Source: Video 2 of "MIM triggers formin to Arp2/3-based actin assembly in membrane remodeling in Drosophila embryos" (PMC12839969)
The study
Early fly embryos are a syncytium, in which nuclei near the surface divide in rapid cycles while the plasma membrane above and between them is remodelled. The authors deplete or overexpress DMIM and examine membrane shape, actin and endocytosis.

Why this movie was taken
It is the DMIM-knockdown member of a live-imaging set that also includes control embryos and embryos overexpressing DMIM. The embryo expresses mim shRNA (mim RNAi) from a maternal Gal4 and is in syncytial cycle 12. The single gray channel is tGPH, a GFP-tagged PH domain that labels the plasma membrane. The large panel appears to be a grazing (surface) confocal section; the strips above and to the right appear to be orthogonal side (sagittal) views. There are 18 frames; the printed clock runs from 00:00 to 13:36 min:sec, about 48 s per frame if evenly spaced. Scale bar 5 µm. No genotype or stage label is printed.

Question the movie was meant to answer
When DMIM is reduced, what does the plasma membrane look like at the surface and in side view during syncytial cycle 12, and does it change over time?

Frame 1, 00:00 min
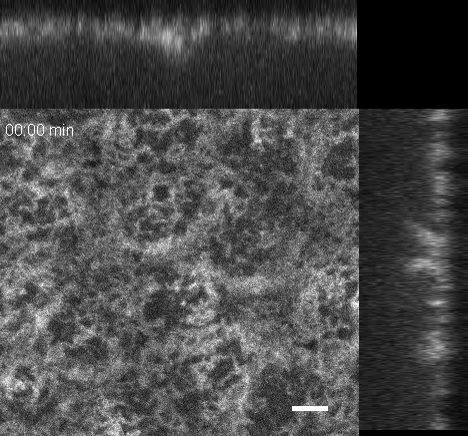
This embryo is a syncytium: nuclei lie beneath one shared plasma membrane and divide without cytokinesis. In wild-type embryos that membrane is stored in apical folds and villous projections. As actin caps grow over the nuclei and Arp2/3- and formin-built actin, exocytosis and endocytosis reshape the surface, furrows dip between neighbouring nuclei, deepen into mitosis and then retract. DMIM's I-BAR domain binds phosphoinositide-rich membrane and in other systems favours outward curvature, and it has been linked to actin and endocytosis, so its depletion could alter either the folds or the furrows. The tGPH reporter follows membrane through its PH domain, which prefers PIP3, so brightness may reflect lipid content as well as folded, stacked membrane.

At the start, the surface membrane is uneven, with tGPH in a patchy mesh of short ridges around dark gaps up to a few micrometres wide. No closed polygonal furrow network surrounds the nuclei. In side view most membrane forms a thin apical band, with only a few local inward extensions, probably short or forming furrows. This would fit early cycle 12, before furrows lengthen, though nuclei are unlabelled. Without the control, I cannot yet attribute this texture to DMIM loss.

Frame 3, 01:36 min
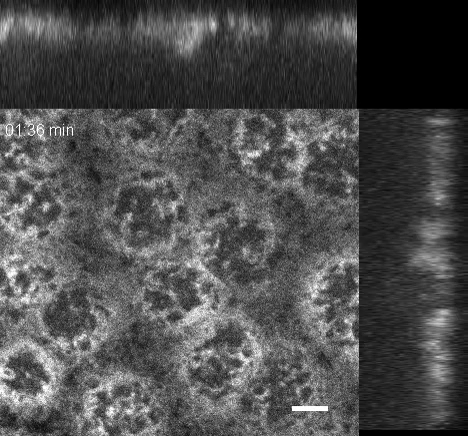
The surface is sorting itself into separate round domains, most likely the caps that form over individual nuclei as interphase of cycle 12 begins. The scattered mesh gathers into discs, partly outlined by 00:48 and roughly 8–10 µm across by 01:36. Each has a tGPH-rich rim and an interior of dark gaps separated by short folds, while membrane between discs becomes smoother and dimmer. Several discs also widen, including the one that begins as a small bright ring. In other embryos, Arp2/3-driven actin growth expands caps outward and pushes membrane toward their edges; that probably explains the rims, though actin is not labelled here. A cap bulging through the optical section could also appear as a widening ring.

In side view, the apical band is now more clearly broken into bright and faint stretches, but inward extensions remain short. Thus, DMIM-depleted membrane still becomes organized into cap-like domains, before any clear furrow lengthening.

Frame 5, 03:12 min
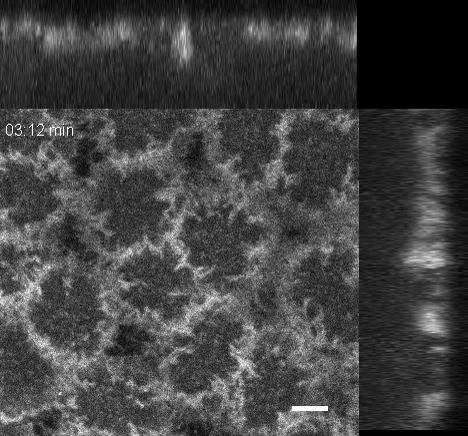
The caps are growing until they meet, and the membrane is collecting into the borders between them, where furrows are starting. By 02:24 the discs have widened, their inner folds are thinning out and several neighbouring rims touch. By 03:12 most cap interiors, roughly 9 µm across, are nearly clear, and shared tGPH-rich borders form a rough, incomplete network. Expanding actin caps probably push and unfold membrane sideways, although a dome rising through the optical section would also look clear inside.

The borders are ragged rather than smooth, with short spurs reaching into the caps, so folded membrane persists at the edges. The darkest patches between caps lack even the faint signal of the cap interiors and are nearly as dark as the space above the embryo in side view, so they are probably fluid outside the embryo, in valleys where caps have not met.

In side view the apical band has broken up, and one inward extension has narrowed and deepened slightly, as expected of an early furrow. DMIM-depleted membrane can therefore begin ingression. A control embryo whose caps are meeting also has spurred borders and dark valleys, so neither feature alone marks loss of DMIM.

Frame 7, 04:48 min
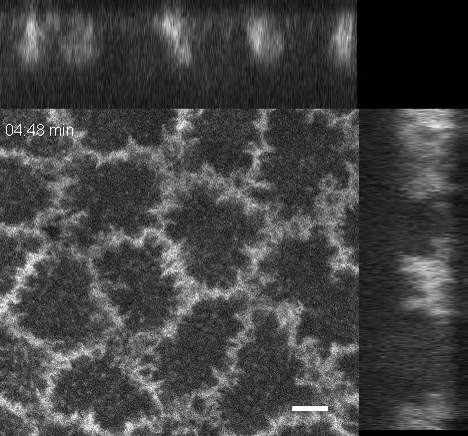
The expanding caps have now met almost everywhere, and their shared borders are becoming furrows that enclose each domain. Caps that were about 9 µm across at 03:12 now average roughly 12 µm, the long axis reaching about 14 µm, and their interiors have lost most remaining folds. Side view supports real clearing, because little tGPH is left at the surface between furrows, although the grazing section is also slightly deeper. The dark gaps shrank by 04:00 and are nearly gone, with one small remnant, which supports reading them as fluid-filled valleys closed by neighbouring caps.

In side view, the broken apical band has resolved into separate inward columns. The leading furrow deepened little, to about 7 µm if the side view shares the surface scale; the others largely caught up, suggesting that contact between caps sets off ingression. Known sources of membrane for this step are unfolding villous surface and exocytosis, which tGPH cannot tell apart.

The borders are still not thin lines: spurs of 1–2 µm project into the caps and meshy membrane fills several junctions. In a control embryo at this clock time the borders also carry spurs but are narrower and smoother. Folded membrane may therefore be held along the furrows more strongly when DMIM is reduced, though this compares one embryo of each kind, not exactly matched in stage or depth of section.

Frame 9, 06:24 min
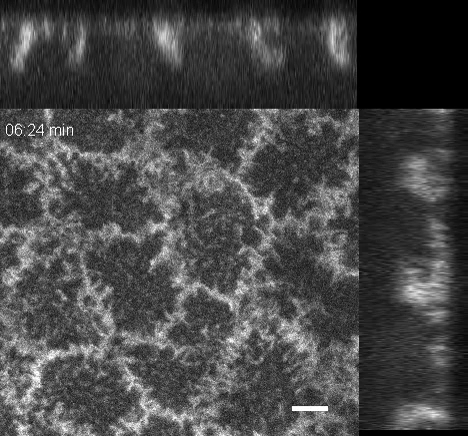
The caps are regaining apical folds while the furrows between them sharpen. Some interiors are textured by 05:36, and by 06:24 many contain short ridges and small loops, mostly near their edges but spreading across the central cap. In side view, faint beaded tGPH reappears at the surface between furrows, so folds are really returning, although the grazing section also lies slightly nearer the surface than at 04:48 and probably exaggerates the change. Surplus membrane may be buckling as cap actin changes, or delivery may be outpacing uptake. The clearing at 04:48 was therefore brief.

The furrows persist: several columns narrow and lean, as if broad folded walls were zipping into sheets, yet their depth stays near 6–7 µm. Around the caps, borders now mix thin, smooth arcs with ragged, looped stretches, so compaction is uneven. In a control embryo at this clock time most cap interiors are still clear, viewed in a somewhat deeper section, so early refolding may belong to the knockdown. Weak membrane uptake after DMIM loss could explain both the loops and the apical folds, but uptake is not reported here.

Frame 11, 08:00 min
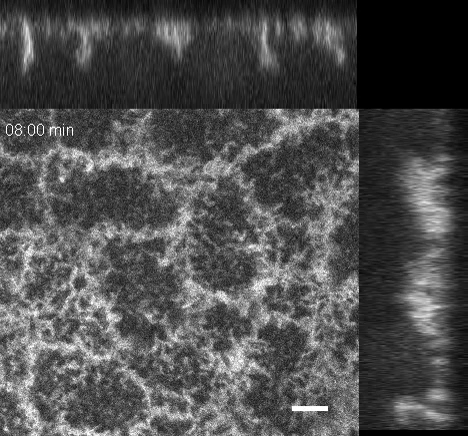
The embryo is gathering membrane into apical folds while its furrows become thinner but stay at roughly the same depth. By 08:00 short ridges and small loops spread beyond many domain edges, most densely where several domains meet, although some interiors remain fairly clear. Side view supports real apical buildup: tGPH becomes more continuous at the surface, and several furrows have broad, folded tops above narrow lower stems, their walls at mid-depth narrowing from about 2.5 µm at 06:24 to 1.7 µm. Membrane may therefore be entering apical folds instead of lengthening furrows, through delivery, weak uptake or relaxation of cap actin; a local rise in PIP3 could add to the signal.

At 07:12 the domains briefly looked clear, enclosed by a nearly complete network of thick, ragged borders, while apical signal persisted in side view. The embryo surface lay nearer the objective in that frame, so the section ran about 1 µm deeper beneath it, which explains this better than folds vanishing and returning within 96 s. The clearing at 04:48 was different, because side view also lost its apical signal then. Domains have elongated, to about 17 by 10 µm at 07:12; a control embryo's caps elongate similarly, so this is probably a normal step of the cycle, perhaps mitosis.

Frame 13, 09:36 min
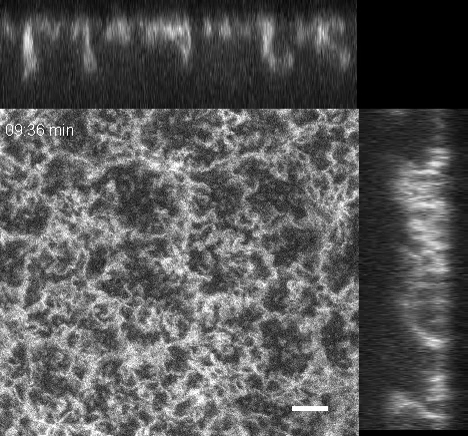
The embryo now carries folds across most of its caps while keeping its furrows. By 08:48 the domain borders had sharpened into a nearly continuous but still ragged network, with some folds inside. By 09:36 small loops and winding ridges cover most of the surface and obscure many borders, leaving only scattered clear patches. Side view shows tGPH in thicker apical clusters between furrows, and the section has moved only about 0.3 µm nearer the surface since 08:48, so most of the buildup is probably real.

The furrows have not retracted: several reach slightly deeper than at 08:00, and one keeps a hooked base, perhaps a bent or obliquely cut sheet. This weakens my suggestion that membrane enters apical folds instead of furrows; both can gain it together.

In wild-type embryos actin caps fragment in mitosis [PMC8149123], and loss of their outward push could let surplus membrane buckle. Dynamin-dependent uptake also falls by metaphase in wild-type embryos [PMC4359736], so surplus left by poor uptake earlier in the cycle is one way DMIM depletion could leave more to fold. Actin, endocytosis and nuclear stage are unlabelled here. In a control embryo at this clock time short folds also appear over the caps, but the borders remain continuous and easy to follow.

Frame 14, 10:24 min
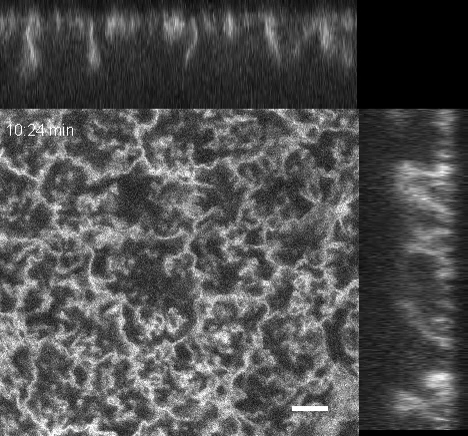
The furrows persist as thin sheets around the caps, while folded membrane persists over the caps themselves. Many borders that the mesh hid at 09:36 now appear as thin, winding lines meeting at junctions. Much of this reappearance probably comes from focus, because the section lies about 0.7 µm farther beneath the surface than at 09:36. Furrow thinning is real but has been gradual: walls at mid-depth were about 2.5 µm wide at 06:24, about 1.7 µm at 08:00 and are about 1.4 µm now. Their two membranes are probably pressing closer together as folds leave the walls, by unfolding or uptake.

Measured from the surface, which has also shifted, the furrows are not shallower: three of four that can be followed reach about 7–8 µm, slightly deeper than at 09:36. Compaction is therefore accompanied by slow lengthening, with far more change in width than in depth. The furrow that had kept a bent foot since about 05:36 now looks nearly straight, so the sheet has unbent or the side view cuts it differently.

Inside the caps, the continuous mesh has broken into loops and islands separated by clear areas, and side view still shows tGPH along the surface between furrows. A control embryo at this clock time has thin, continuous borders and only scattered clusters over its caps. Dense apical folds outlasting furrow thinning therefore probably reflects DMIM loss, which would fit weak remodelling or uptake, neither of which is labelled.

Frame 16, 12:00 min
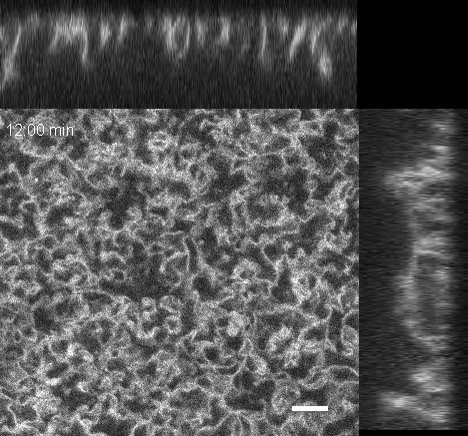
The embryo is again covered in apical folds, and these now reach deeper beneath the surface while its furrows remain in place. By 11:12 fine, tightly winding ridges hide nearly all the thin borders; by 12:00 the loops and curved ridges stand out more sharply, at about the same spacing, with only a few border segments traceable. The clear patches left at 10:24 shrink but stay in place, so folding has spread inward over the caps. The quick return suggests that the opening of the mesh at 10:24 was partly a slightly deeper section rather than real fold loss.

Side view shows the main change: many more narrow projections lie between the furrows, about 5–6 µm deep, nearly as deep as the furrows were earlier. The furrows have not retracted: most reach 6–8 µm at 11:12, and at 12:00 two tips lie at about 9–10 µm. Others appear as curved or paired sheets, including one nearly enclosing loop, probably sheets bending around a cap and cut obliquely. Surface membrane is therefore accumulating alongside the furrows.

In a control embryo at this clock time the side view has a thin apical rim and only the main furrows, several about 8–10 µm deep, and its borders stay continuous. Deep folding over the caps is therefore probably a consequence of reduced DMIM. Loss of cap actin support, with poor uptake leaving the surplus, could produce it, but neither process is labelled.

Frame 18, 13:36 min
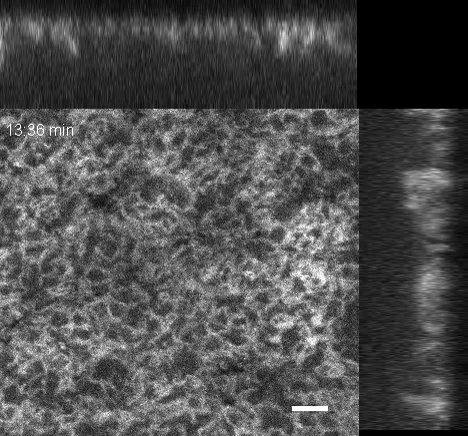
The embryo is now dismantling its furrows and returning to a surface covered in fine folds, as expected when furrows retract at the end of a syncytial cycle. In side view the inward sheets are already fewer and mostly shorter by 12:48, though one slanted sheet still reaches about 8 µm. By 13:36 most have merged into a thin apical band, with only short stubs of about 5 µm left, similar to the extensions at the start. Over the same interval the sharply outlined loops give way to a fainter mesh with small dark gaps at about the same spacing, and the domain borders can no longer be followed. The deep projections between furrows also shorten, so apical folds and furrows withdraw together.

Membrane from the furrows is probably being drawn back into shallow apical folds, with some perhaps internalized; tGPH cannot separate these routes. A tGPH-rich patch near some remaining stubs may be densely folded membrane or a local rise in the lipids or proteins that bind the reporter.

A control embryo also loses its furrows and ends in a patchy mesh at about this clock time. DMIM-depleted membrane can thus build and retract furrows, and the final mesh is not by itself abnormal; the excess lies in the folding over the caps beforehand, probably through impaired remodelling or uptake.

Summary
The syncytial embryo shares one plasma membrane among its nuclei and reshapes it each cycle, making folds above the nuclei and furrows between them. Known drivers are actin caps, exocytosis and endocytosis; only membrane (tGPH) is seen here. At 00:00 the DMIM-depleted embryo has a patchy, folded surface and few inward extensions. By 01:36 it organizes disc-like domains, probably caps, which widen and meet between 03:12 and 04:48 as their interiors clear and ragged borders ingress to about 7 µm. Between 05:36 and 09:36 apical folds return over the caps while furrows persist, thin gradually and deepen only modestly. By 10:24 many furrows are thin sheets, yet loops remain over the caps. Folding covers the surface again by 11:12, and by 12:00 the folds reach deep between the furrows at unchanged spacing. From 12:48 to 13:36 furrows and deep folds shorten together and the surface returns to a fine mesh. The clear look at 07:12, and part of the open mesh at 10:24, come from the section lying about 1 µm deeper beneath the surface.

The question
With DMIM reduced, the surface membrane is strongly folded for much of the cycle, and it does change. Folds surround dark gaps at 00:00, are largely confined to ragged borders at 03:12–04:48, spread over the caps by 09:36 and form a fine mesh at 13:36. In side view, a thin apical band gives rise to columns (03:12–04:48), then narrow, leaning or curved sheets with many projections between them (10:24–12:00), and largely returns to a band by 13:36. The companion control embryo also has spurred early borders, dark valleys, elongating caps, late folds over the caps and a final mesh. It differs in keeping smooth, continuous borders and a thin apical rim through 12:00, with only scattered clusters over the caps, and in furrows that reach about 10 µm at 11:12, when most here reach 6–8 µm. Reduced DMIM therefore probably leaves excess apical folds and shallower furrows without preventing furrow formation or retraction. This rests on one embryo of each kind, and the control's surface section is somewhat deeper; side views avoid that problem.

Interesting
First, apical folds and furrows coexist, and both gain membrane late (08:00–12:00), so one need not feed the other; delivery may exceed uptake. In companion embryos tagged DMIM is cortical in interphase and prophase but cytosolic at metaphase, so late folding could reflect a task left undone earlier. I am moderately confident of the coincidence, not the cause. Full-volume measurement of membrane area, with dye-uptake assays in control and knockdown embryos, would test it.

Second, furrow walls thin from about 2.5 µm at 06:24 to 1.4 µm by 10:24 while depth rises by about 1 µm at most, whereas control furrows deepen from about 7 to 10 µm later in the cycle. Compaction and deepening may be separately controlled, with DMIM loss sparing the first more than the second. Confidence is moderate, because oblique cuts matter. Tracking width and depth of the same furrows, with labelled actin and myosin and acute Arp2/3 or formin inhibition, could separate them.

Third, retraction is uneven: at 13:36 a tGPH-rich, folded patch lies near remaining stubs while neighbouring furrows have largely gone. A mitotic wave crossing the field, local slow uptake or a reporter effect could explain this; the tGPH domain prefers PIP3 but also carries conserved Arf-binding residues [PMC4640550]. Confidence is low, from one embryo. A histone marker would test timing, and a membrane marker that does not depend on lipid binding would separate lipid from folding.

